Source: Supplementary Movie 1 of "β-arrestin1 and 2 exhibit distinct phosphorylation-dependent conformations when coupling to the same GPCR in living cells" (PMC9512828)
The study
The authors compare how the two β-arrestins couple to the parathyroid hormone 1 receptor (PTH1R) in living HEK293-derived cells, using energy-transfer sensors, arrestins lacking the finger loop, cells without GRK kinases and live confocal imaging.

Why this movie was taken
It belongs to a set of six on arrestin and receptor localisation with agonist. The caption does not name the condition; from the file order it is probably wild-type β-arrestin1 in β-arrestin1/2 double knockout cells, but the isoform and cell line are not certain. Cells carry PTH1R-CFP (blue), β-arrestin-YFP (green) and the early endosome marker Rab5-mCherry (red). The agonist is PTH(1-34), 100 nM in the paper's imaging; the moment of addition in this movie is not stated. Single panel, 27 frames, printed clock 0 to 780 s (about 30 s apart if evenly spaced). Scale bar 10 µm.

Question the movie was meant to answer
Does the distribution of receptor, β-arrestin and Rab5 change over time with agonist, and if so where and when?

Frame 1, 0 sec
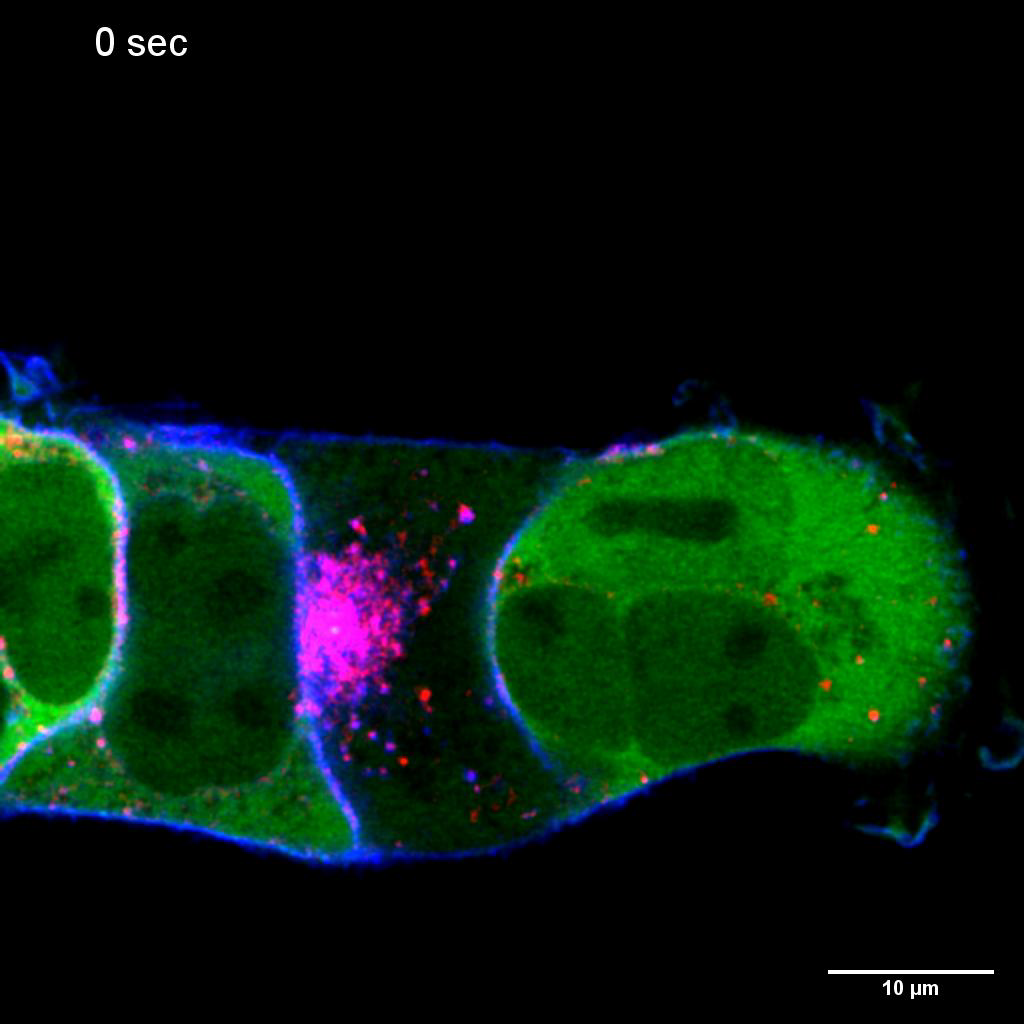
PTH1R is a class B G protein-coupled receptor that signals through Gs when PTH binds. In other work, the active receptor is phosphorylated on its C-terminal tail by GRKs and then recruits β-arrestin from the cytosol. Arrestin limits further G protein coupling and links the receptor to clathrin and AP2, so that receptor and arrestin can enter Rab5-positive early endosomes together. The experiment asks whether, where and when PTH(1-34) drives that redistribution.

The cells look largely unstimulated, although the time of agonist addition is unknown. PTH1R sits mainly at the plasma membrane, outlining free edges and cell contacts. β-arrestin fills the cytosol of the end cell almost evenly, with no obvious accumulation on its Rab5 endosomes, as expected for a soluble pool not yet engaged by receptor. It also enters the nuclei at a lower level and spares the nucleoli; this fits β-arrestin1 better than β-arrestin2, which is usually exported from nuclei, but does not settle the isoform.

The middle cell, with little arrestin, holds a dense cluster of PTH1R and Rab5, probably a juxtanuclear biosynthetic or recycling pool, so intracellular receptor alone will not demonstrate agonist-driven uptake. Arrestin also looks bright along the leftmost cell's border, where thin cytosol and true membrane binding are hard to separate.

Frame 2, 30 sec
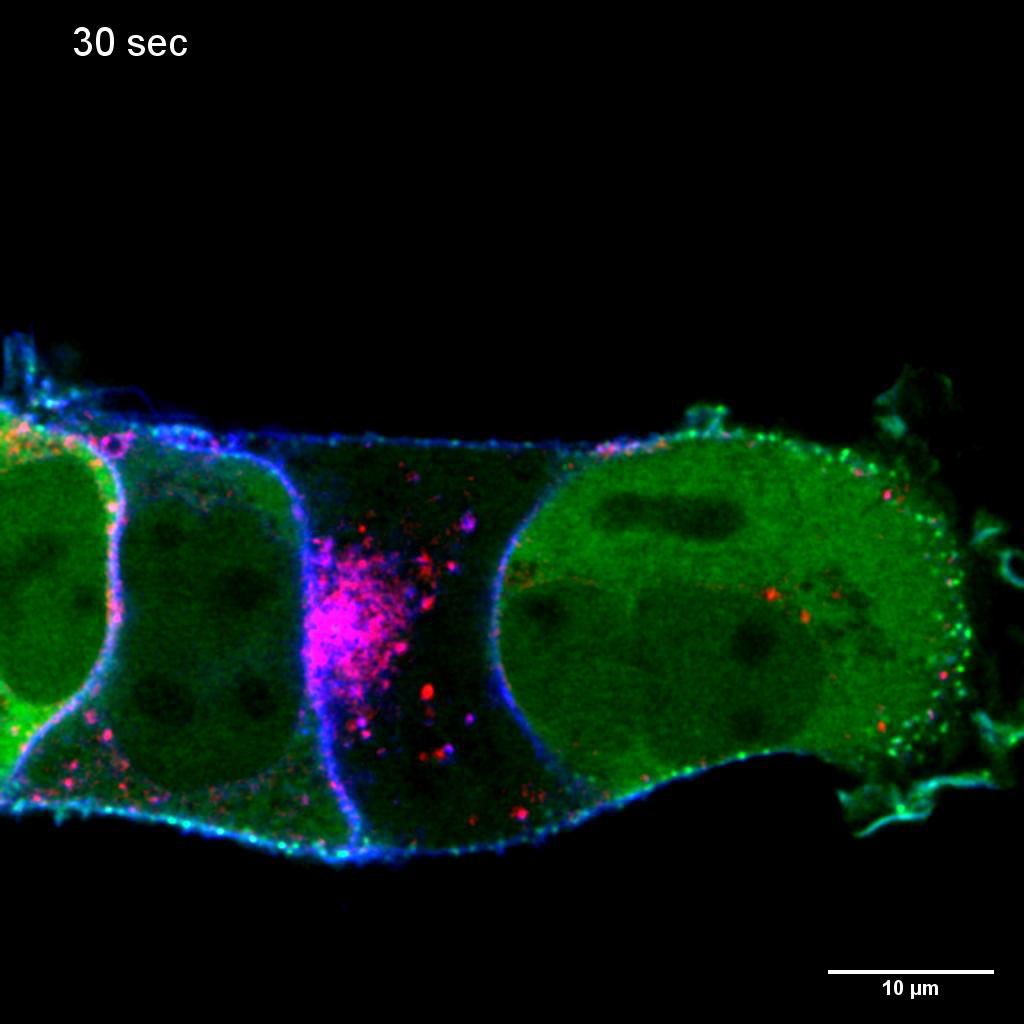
Β-arrestin has moved from the cytosol to the plasma membrane within 30 s, so PTH(1-34) has very probably reached the cells by now. In the end cell, β-arrestin now forms many discrete puncta along the free surface and fills the thin membrane folds outside it, where PTH1R dominated before. The cytosol of both the end cell and the left neighbour has already lost about a third of its arrestin signal, while the leftmost cell's has changed little. The cells' lower free edge gains a beaded arrestin signal over receptor too.

Active, probably GRK-phosphorylated receptor would capture diffusing arrestin this quickly. The spotted pattern suggests that the complexes gather in clathrin-coated pits, though clathrin is not labelled. Most puncta lack Rab5, so this looks like recruitment at the surface rather than delivery to early endosomes; deeper Rab5 endosomes still show no clear arrestin. Puncta slightly inside the end cell's rounded margin may lie on sloping membrane.

The contact between the middle and end cells remains mostly receptor without obvious arrestin, perhaps because the ligand enters the cleft slowly, or because the arrestin-poor neighbour contributes much of that receptor.

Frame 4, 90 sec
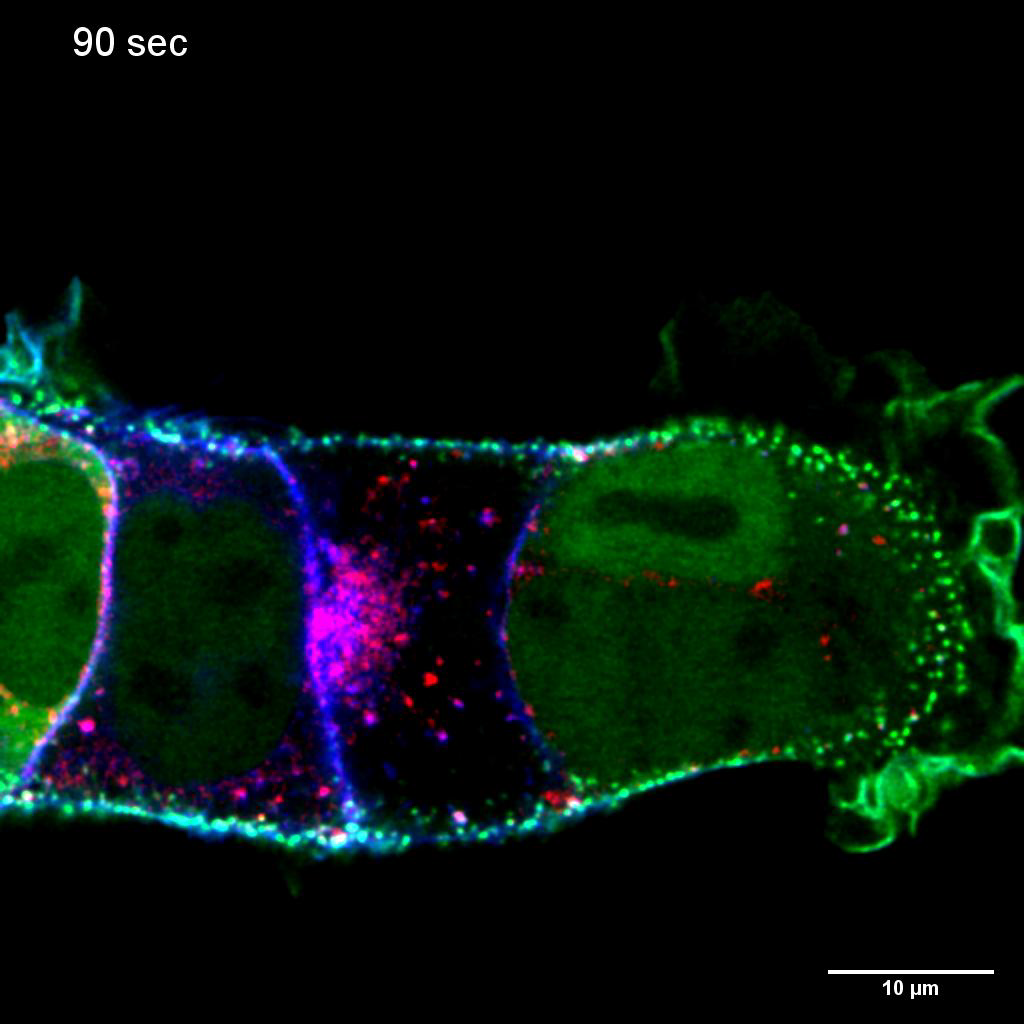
The cells are now emptying their cytosolic β-arrestin onto the receptor-bearing surface. By 90 s the end cell's cytosol has lost about four-fifths of its arrestin signal while membrane puncta multiply and brighten, and the left neighbour's cytosol is mostly drained by 60 s as its lower edge becomes densely beaded. Binding is therefore drawing down a finite soluble pool. In the end cell, a sharply bounded compartment with an elongated dark nucleolus keeps about two-thirds of its arrestin and contains no Rab5 endosomes, so it is probably another nucleus; nuclear arrestin apparently drains more slowly, perhaps because it must cross the envelope.

The middle cell's faint cytosolic arrestin disappears as its free edges become beaded. Both it and the left neighbour therefore have arrestin to recruit, yet the contact between them gains none. That favours poor ligand access to the clefts over arrestin shortage, though local pool depletion could contribute. The leftmost cell loses only about a quarter of its cytosolic arrestin, so its response is weaker or delayed.

Most puncta still lack Rab5, and deep Rab5 endosomes lack arrestin. A few triple-positive spots near the edges could be early transfer or overlap, so uptake is not yet established.

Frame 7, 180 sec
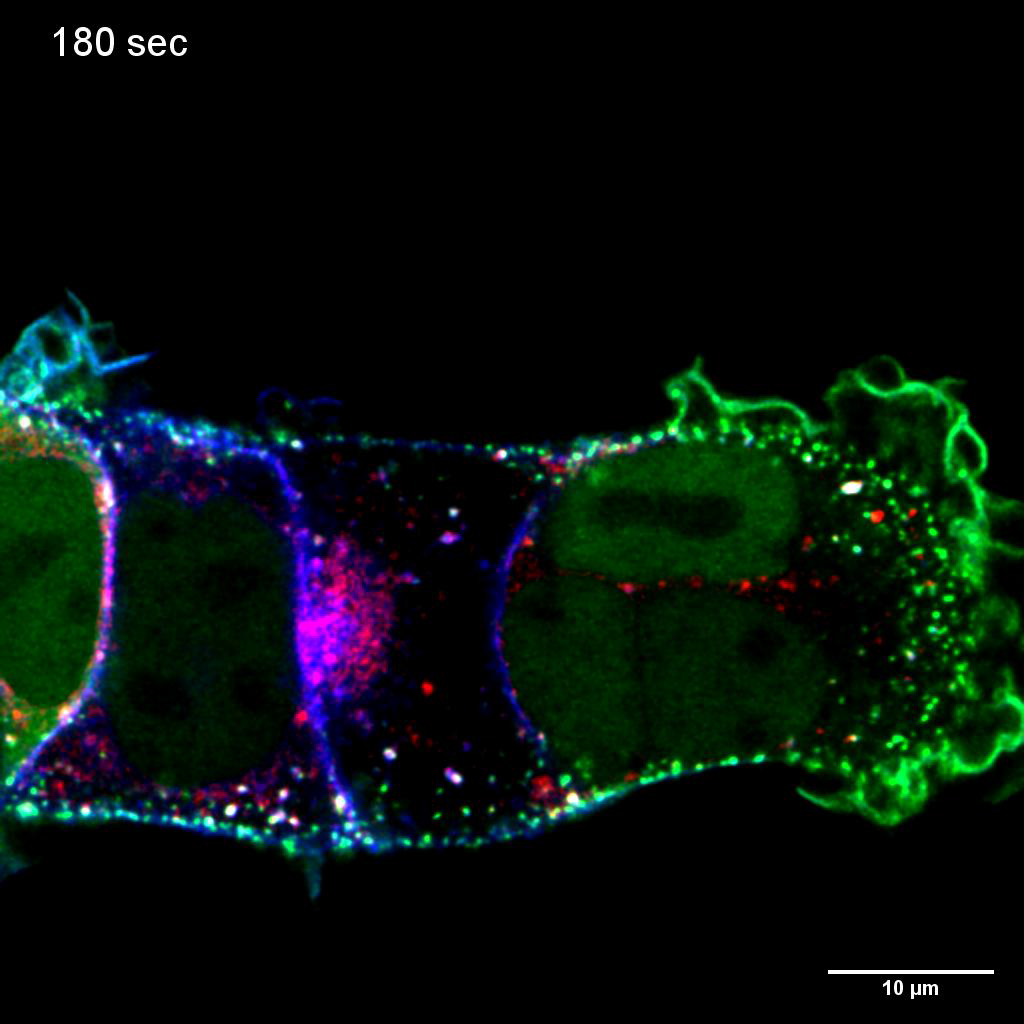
The cells are now moving receptor–arrestin complexes from the surface into early endosomes. The left neighbour leads: triple-positive bodies lie just inside its lower edge by 120–150 s and brighten by 180 s. In the end cell, a small triple-positive compartment just inside the margin at 120 s is larger by 150 s and carries PTH1R, β-arrestin and Rab5 at high intensity by 180 s; similar bodies appear inside the middle cell. Their size and growth suggest that incoming vesicles fuse with Rab5 endosomes, and that arrestin stays bound to receptor during entry, as class B receptors are known to allow. Transfer is still partial: many arrestin puncta lack Rab5, several Rab5 endosomes lack arrestin, and the end cell's puncta now spread inward, probably as newly internalised vesicles.

The end cell's cytosol is nearly empty of free arrestin, so its nuclei now stand out as brighter than the cytosol around them, the reverse of the start. They are also dimming, partly by bleaching but probably also by export toward the depleted cytosol.

The contacts and the receptor–Rab5 cluster remain largely arrestin-free, so the cluster is probably not a product of this uptake.

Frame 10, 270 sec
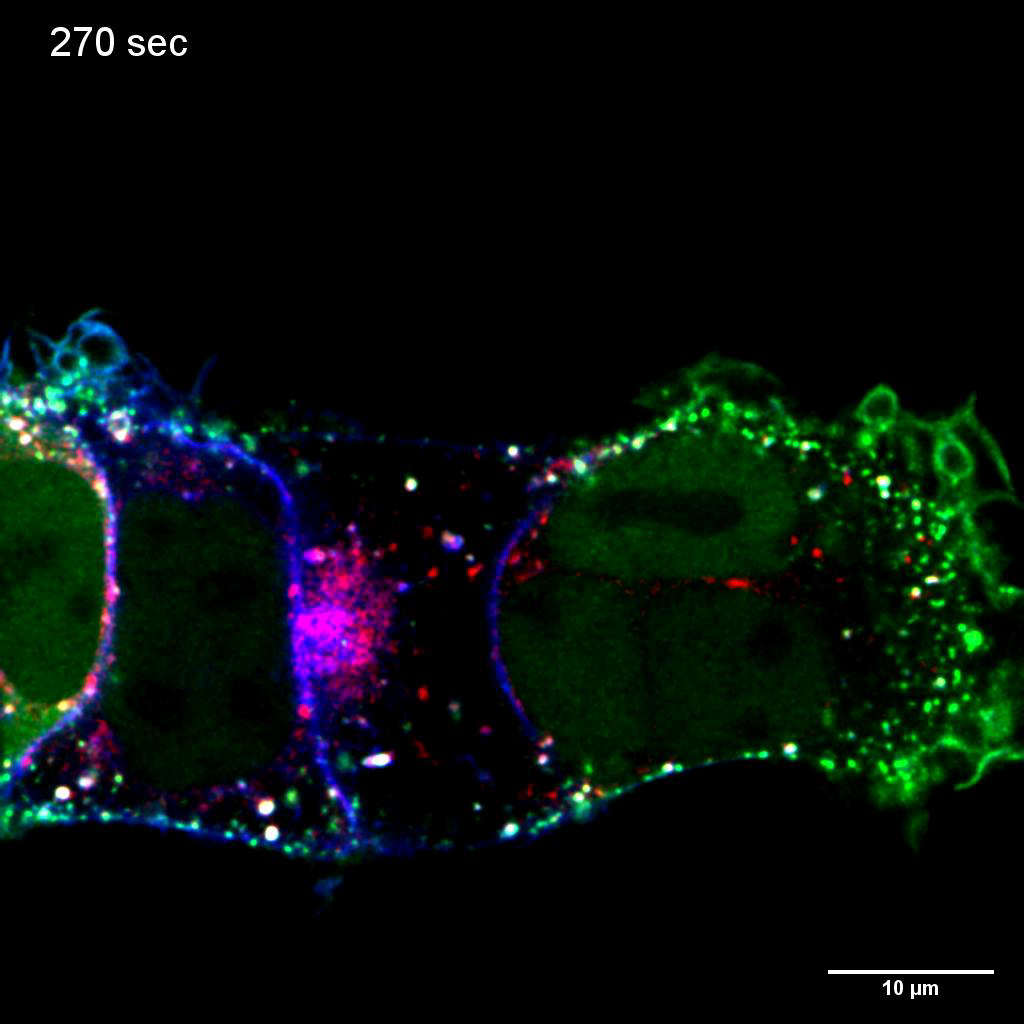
The cells are now shifting receptor and arrestin from the surface into early endosomes. Just inside the end cell's margin, a Rab5 endosome that had only a small arrestin spot beside it at 180 s acquires arrestin and receptor by 240 s and becomes triple-positive, so existing endosomes probably receive these complexes by vesicle fusion. The triple-positive body beside it moves about 2 µm toward the nucleus, probably along microtubules.

Along the left neighbour's lower edge, many small triple-positive spots give way to fewer, larger ones, which suggests endosome fusion. Near its upper edge, one body now shows all three markers around a dark lumen, as if on a limiting membrane. The middle cell loses most of the arrestin beads from both its upper and lower free edges, and part of the receptor, consistent with uptake, though a focal shift could contribute.

The leftmost cell now holds several triple-positive puncta above its nucleus while its cytosol stays arrestin-rich, supporting a slower response rather than failure. Most end-cell puncta still lack Rab5; the contacts and receptor–Rab5 cluster are unchanged.

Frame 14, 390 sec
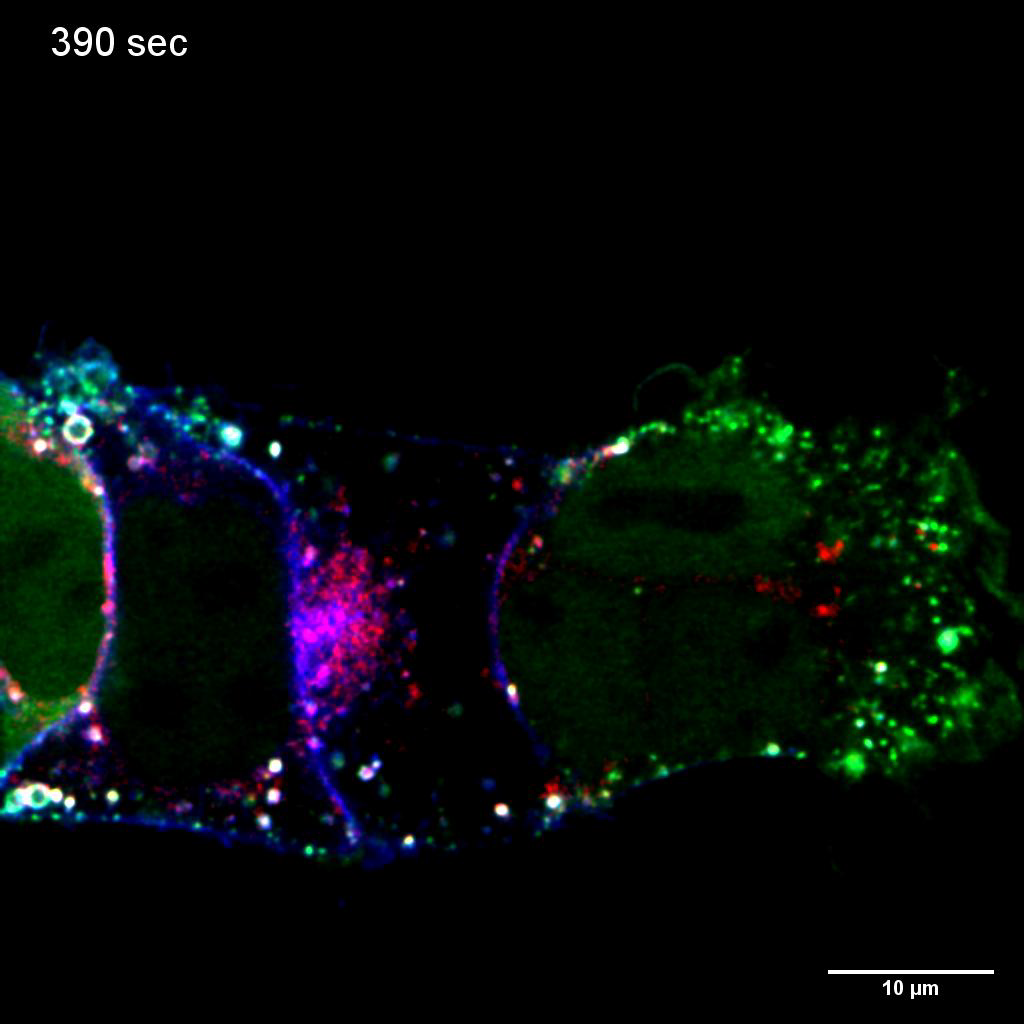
The cells are now consolidating internalised receptor and arrestin into fewer, larger early endosomes while free surfaces lose arrestin. In the left neighbour, triple-positive endosomes about 1.5–2 µm wide show dark lumens, one near the lower edge from 360 s and a bright one by the contact with the leftmost cell at 390 s. The latter is new to this plane: the dark-lumened endosome of 270 s lies apart from it, having drifted inward and faded. Arrestin and receptor on these limiting membranes fit complexes that persist after entry. Vesicle fusion probably builds them, although overexpressed Rab5 can itself enlarge endosomes.

The left neighbour's lower edge loses about 40% of its arrestin signal but much less of its receptor, and the end cell's arrestin-rich folds shrink or leave the focal plane. That cell's small arrestin puncta mostly still lack Rab5, and several bright triple-positive spots disappear. Its largest arrestin body, however, slowly gains receptor and Rab5 signal, and an elongated Rab5 body touches it at 360 s, so delivery from Rab5 endosomes is possible. Other Rab5 endosomes become larger and irregular near the nuclei without gaining arrestin. The contacts and receptor–Rab5 cluster largely persist.

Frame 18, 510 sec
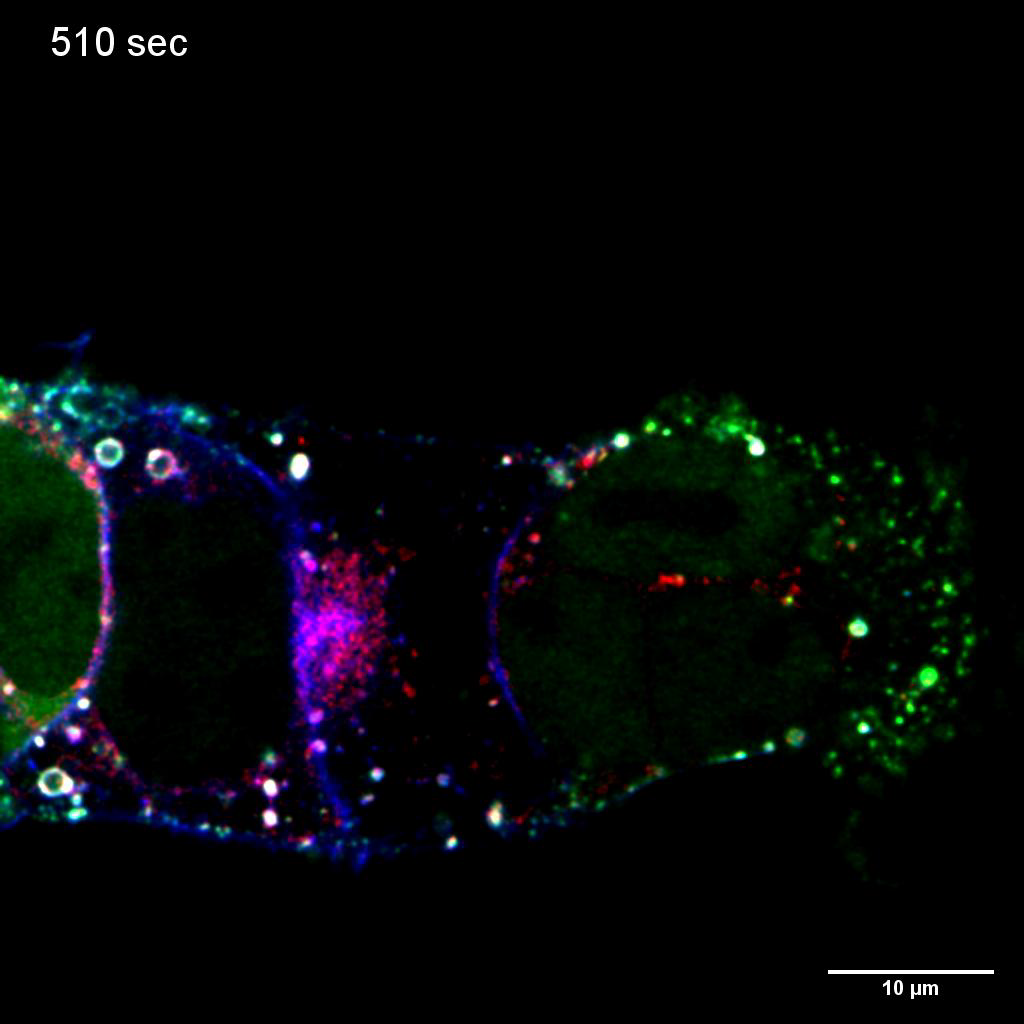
Large arrestin bodies in the end cell are now becoming Rab5 endosomes. Its largest one turns strongly triple-positive with a marked rim at 420 s, then apparently travels about 4 µm toward the nuclei by 510 s; a second, near the lower margin, gains Rab5 and shows a rim by 480 s. Arrestin-bearing carriers thus acquire Rab5 late here, by fusion or direct recruitment.

The left neighbour keeps gathering receptor and arrestin into large endosomes. Its upper bright one drifts about 2 µm inward. Near it, a second ring from 420 s touches Rab5-rich bodies; its rim carries less arrestin, so arrestin content differs between endosomes. Near the lower edge, a cluster becomes one larger ring with a small attached body by 450–480 s, and in the middle cell adjacent spots give way to a teardrop, then an oval body. Both sequences fit vesicle fusion.

The end cell's outer folds largely disappear and its small puncta become sparser, mostly without Rab5, as its margin pulls in, though focus may contribute. Rab5 bodies gather between its nuclei, mostly without arrestin. The contacts and receptor–Rab5 cluster persist, and the leftmost cell's cytosol still holds free arrestin when the other cells' is gone.

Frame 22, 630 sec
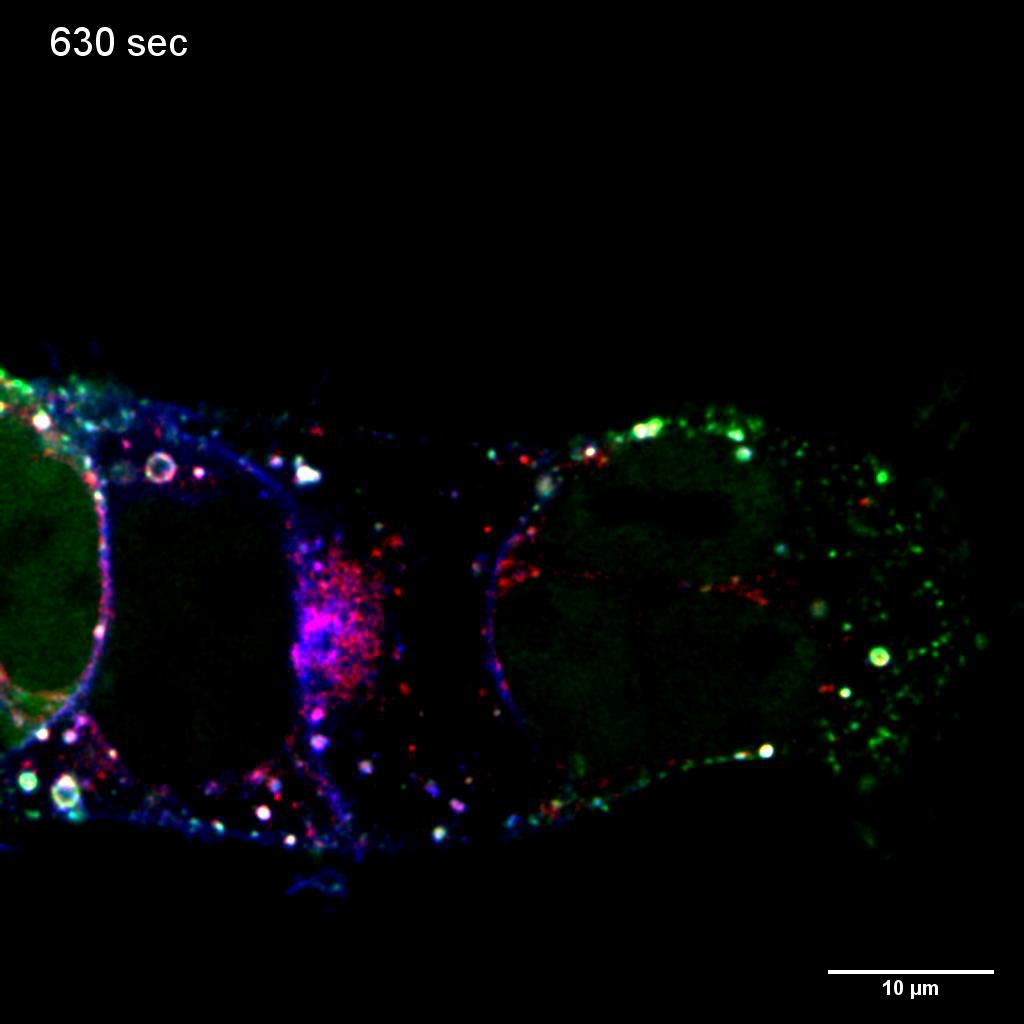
The cells are still maturing their receptor–arrestin endosomes. In the end cell, another large arrestin body, Rab5-poor at 510 s, gains Rab5 and receptor signal by 540 s, travels about 3 µm inward and shows a marked rim by 630 s, the third in this cell to do so. The triple-positive body that had preceded it dims sharply at 540 s to a faint disc, which stays separate and drifts about 2 µm toward the nuclei; it has probably left focus, so the new body's Rab5 did not come from merging with it. Smaller arrestin puncta in this cell become sparser and mostly still lack Rab5.

In the middle cell, the oval endosome becomes lobed as small bodies gather against it, suggesting docking. The left neighbour's lower ring becomes elongated, and a bright arrestin-rich body appears beside it. Its upper ring fades abruptly to a faint disc between 540 and 570 s, probably by leaving focus, since the second ring keeps its markers. Nearer the upper edge, an elongated compartment about 3 µm long is outlined by receptor and arrestin with almost no Rab5.

The arrestin-poor contacts and receptor–Rab5 cluster persist, so redistribution remains incomplete.

